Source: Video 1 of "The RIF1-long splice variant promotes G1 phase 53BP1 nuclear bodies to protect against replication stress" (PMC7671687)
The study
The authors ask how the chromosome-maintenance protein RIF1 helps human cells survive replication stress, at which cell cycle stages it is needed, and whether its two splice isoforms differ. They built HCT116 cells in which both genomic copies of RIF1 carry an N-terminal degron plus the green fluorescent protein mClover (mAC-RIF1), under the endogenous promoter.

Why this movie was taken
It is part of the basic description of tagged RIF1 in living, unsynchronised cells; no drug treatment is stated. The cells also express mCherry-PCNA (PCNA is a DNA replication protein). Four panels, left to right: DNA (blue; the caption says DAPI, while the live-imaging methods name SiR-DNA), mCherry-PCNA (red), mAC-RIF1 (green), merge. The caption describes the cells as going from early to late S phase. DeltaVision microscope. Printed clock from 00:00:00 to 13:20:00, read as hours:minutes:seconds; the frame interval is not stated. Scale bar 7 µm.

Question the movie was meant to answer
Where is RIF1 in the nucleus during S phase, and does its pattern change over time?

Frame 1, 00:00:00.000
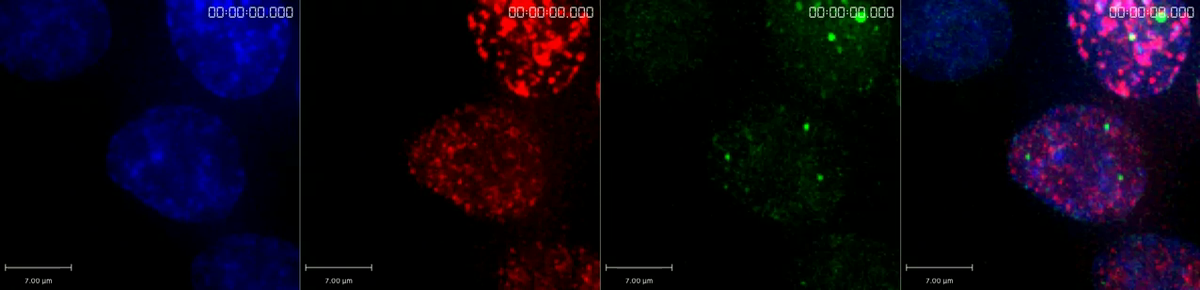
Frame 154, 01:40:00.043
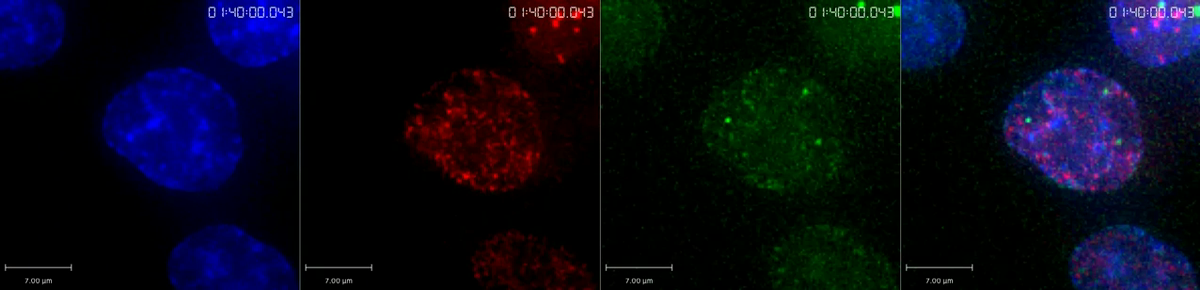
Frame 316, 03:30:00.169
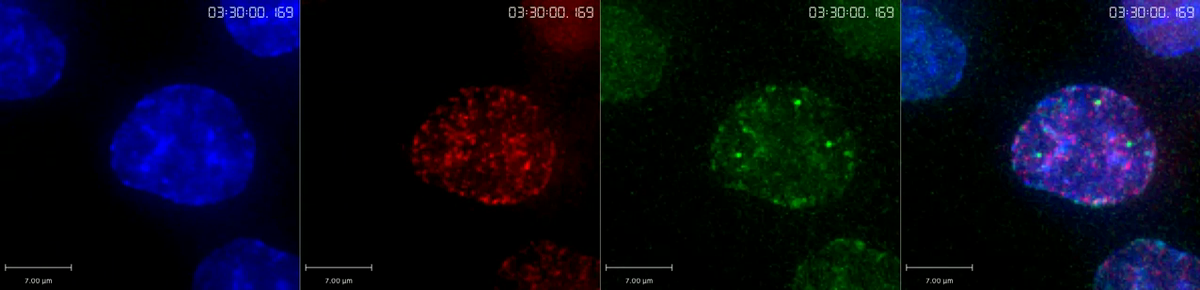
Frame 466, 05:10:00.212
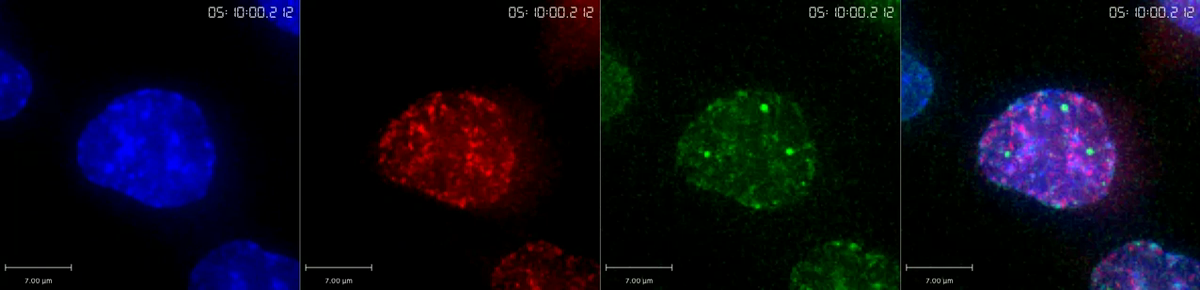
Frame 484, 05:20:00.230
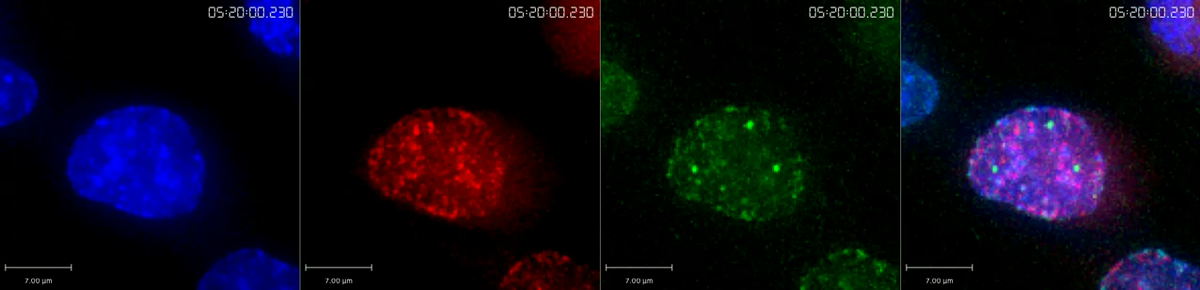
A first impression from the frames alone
RIF1 bodies persist through more than 13 h of S phase and gain RIF1 while the surrounding pool does not. Seen: three bodies keep a recognisable triangle from 00:00:00 to 13:20:00 while PCNA goes from fine scattered foci to rim foci to coarse interior clusters. They become larger and brighter relative to the diffuse RIF1 pool, most clearly after about 03:00, so bleaching alone cannot explain the change. Known: single replication foci are much shorter-lived, and 53BP1 bodies are mainly a G1 structure. Inference: these are stable chromatin-anchored compartments, perhaps 53BP1-type bodies over inherited lesions that are resolved only late or not at all. Continued recruitment during S phase, instead of gradual dissolution, is the unexpected part.

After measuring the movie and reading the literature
RIF1 spots last and grow through S phase
In the one human nucleus that could be followed, the same three bright spots of the protein RIF1 lasted more than 13 hours of DNA copying and became about twice as bright, which the authors already mention briefly as intense spots that accumulate; the paper's own staining makes it unlikely that they are 53BP1 damage bodies.

RIF1 helps set when DNA is copied and protects damaged DNA. In this film one nucleus carries three bright RIF1 bodies while PCNA passes from fine foci to rim foci to coarse clusters. Are they the same bodies, do they gain RIF1, and are they 53BP1-type damage bodies?

First, what cannot be tested: there is no 53BP1 marker, no FRAP and no raw z-stack. Identity, exchange and true mass stay open, and every count below comes from one nucleus.

The bodies are the same. After registration each was followed through all 81 real time points, and at 81 of 81 the three were the brightest RIF1 spots in that nucleus.

They grow, 3 of 3. From 01:10 to the end, background-subtracted signal rises 2.5-, 1.9- and 2.5-fold; area above a fixed level, which tolerates saturation, rises about threefold. Small RIF1 spots rise and then fall, and the nuclear median rises by about a third and then eases, so brightening of the display alone does not explain it.

Some results go against a clean story. The black level jumps at 01:10, so the apparent body-to-pool ratio is as high at the start as at the end. A neighbour that seemed to show the same growth was drifting into view, so I do not count it. In Video 2, in late S/G2, bodies persist for at least 160 minutes but do not grow: one loses more than half its signal and three lose 6-21%. They are gone by metaphase. Growth in G2, which the text implies, was not seen in that cell.

The 53BP1 reading is unlikely. In Figure 1H, large RIF1 foci mostly lack 53BP1 and FANCD2, as the caption says; undrugged G1 cells average about 0.15-0.2 RIF1-positive 53BP1 bodies. A labelling inconsistency in Figure 5-figure supplement 2 slightly weakens the second point. Stress from 0.5 uM SiR-DNA could affect growth or lengthen S phase, although the bodies exist from time zero.

The authors already write that intense RIF1 foci 'accumulated through S phase and G2 (Video 1)' and that 3-6 prominent foci are common. Single-body identity and a measured gain are what is added. A HeLa study reports a constant RIF1 pattern; fly Rif1 foci vanish before their DNA replicates, a contrast this movie cannot settle because PCNA at the bodies was not distinguishable from chance.

Verdict: real, largely reported; damage-body interpretation unlikely.

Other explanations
1. 53BP1-type bodies over inherited lesions (first reader): about 10%. Against: Figure 1H and its caption, 'not with 53BP1 or FANCD2'; a small overlap is visible in one neighbouring cell. Undrugged G1 cells average about 0.15-0.2 RIF1-positive 53BP1 bodies and about 65% have no 53BP1 body. For: RIF1 joins 53BP1 bodies in G1 after aphidicolin. Those counts are G1 only. The caption of Figure 5-figure supplement 2 calls values near 1.0 'untreated', matching the aphidicolin bars of Figure 5C, an inconsistency that slightly weakens this argument. 
2. SiR-DNA and light stress driving the growth: about 12%. For: 0.5 uM SiR-DNA in Methods, S/G2 delay at 0.25-1 uM in other lines, and an S phase over 13 h. Against as origin: bodies present at time 0 and in fixed immunostained cells. It could still affect their growth; no dye-free film exists. 
3. Display scaling, focus, nuclear rounding or saturation producing the growth: about 7%. For: black-level jump at 01:10, shrinking late nucleus. Against: smaller spots fall while the bodies rise, and most growth precedes the late rounding. 
4. Replacement by new bodies: about 1%. Against: uniquely brightest at 81 of 81 time points.

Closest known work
PMC7671687 (source, opened): nearest; same movie and the same claim of accumulating intense foci. Left over: identity of single bodies and a measured 1.9-2.5-fold gain, in one nucleus. PMC11311332 (opened): HeLa RIF1-EGFP with mCherry-PCNA, pattern constant from G1 to M and foci persisting in G2; no growing large bodies reported. PMC5963817 (opened): fly Rif1 foci vanish one by one just before PCNA arrives; here they stay through S. PMC8955891 (review, opened): conflicting mammalian reports on Rif1 at replicating heterochromatin. PMC5962532 (opened): SiR-Hoechst delays S/G2. PMC12214830 (opened for selected words): no persistent S-phase bodies in the passages shown. PMC10509460 (abstract only).

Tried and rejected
Tracker without registration jumped to rim spots; discarded. Whole-movie body:pool ratio rejected because of the 01:10 jump. The upper-left neighbour as a second growing nucleus: dropped, because it drifts into view as its top spot brightens (area 2,273 to 12,256 px over time points 28-44), and from then on its two bodies look roughly steady. Video 2 pooled flux (about 80,000 to 47,000): masks and double counts made it unreliable, and seed-tracking replaced it; in that test 9 seeds collapsed to 6 distinct positions, one was repeatedly lost, and the top cluster was not resolved. The rest at 0 vs 160 min: 9486 to 3939, 10250 to 9652, 9421 to 8556, 10314 to 8113: one clear decline, three small ones, all limited by saturation. PCNA passage through bodies: brief peaks up to about 1.8, hourly means at the 14th-84th percentile of random positions; inconclusive. Two searches for older fixed-cell Rif1 papers did not find them.

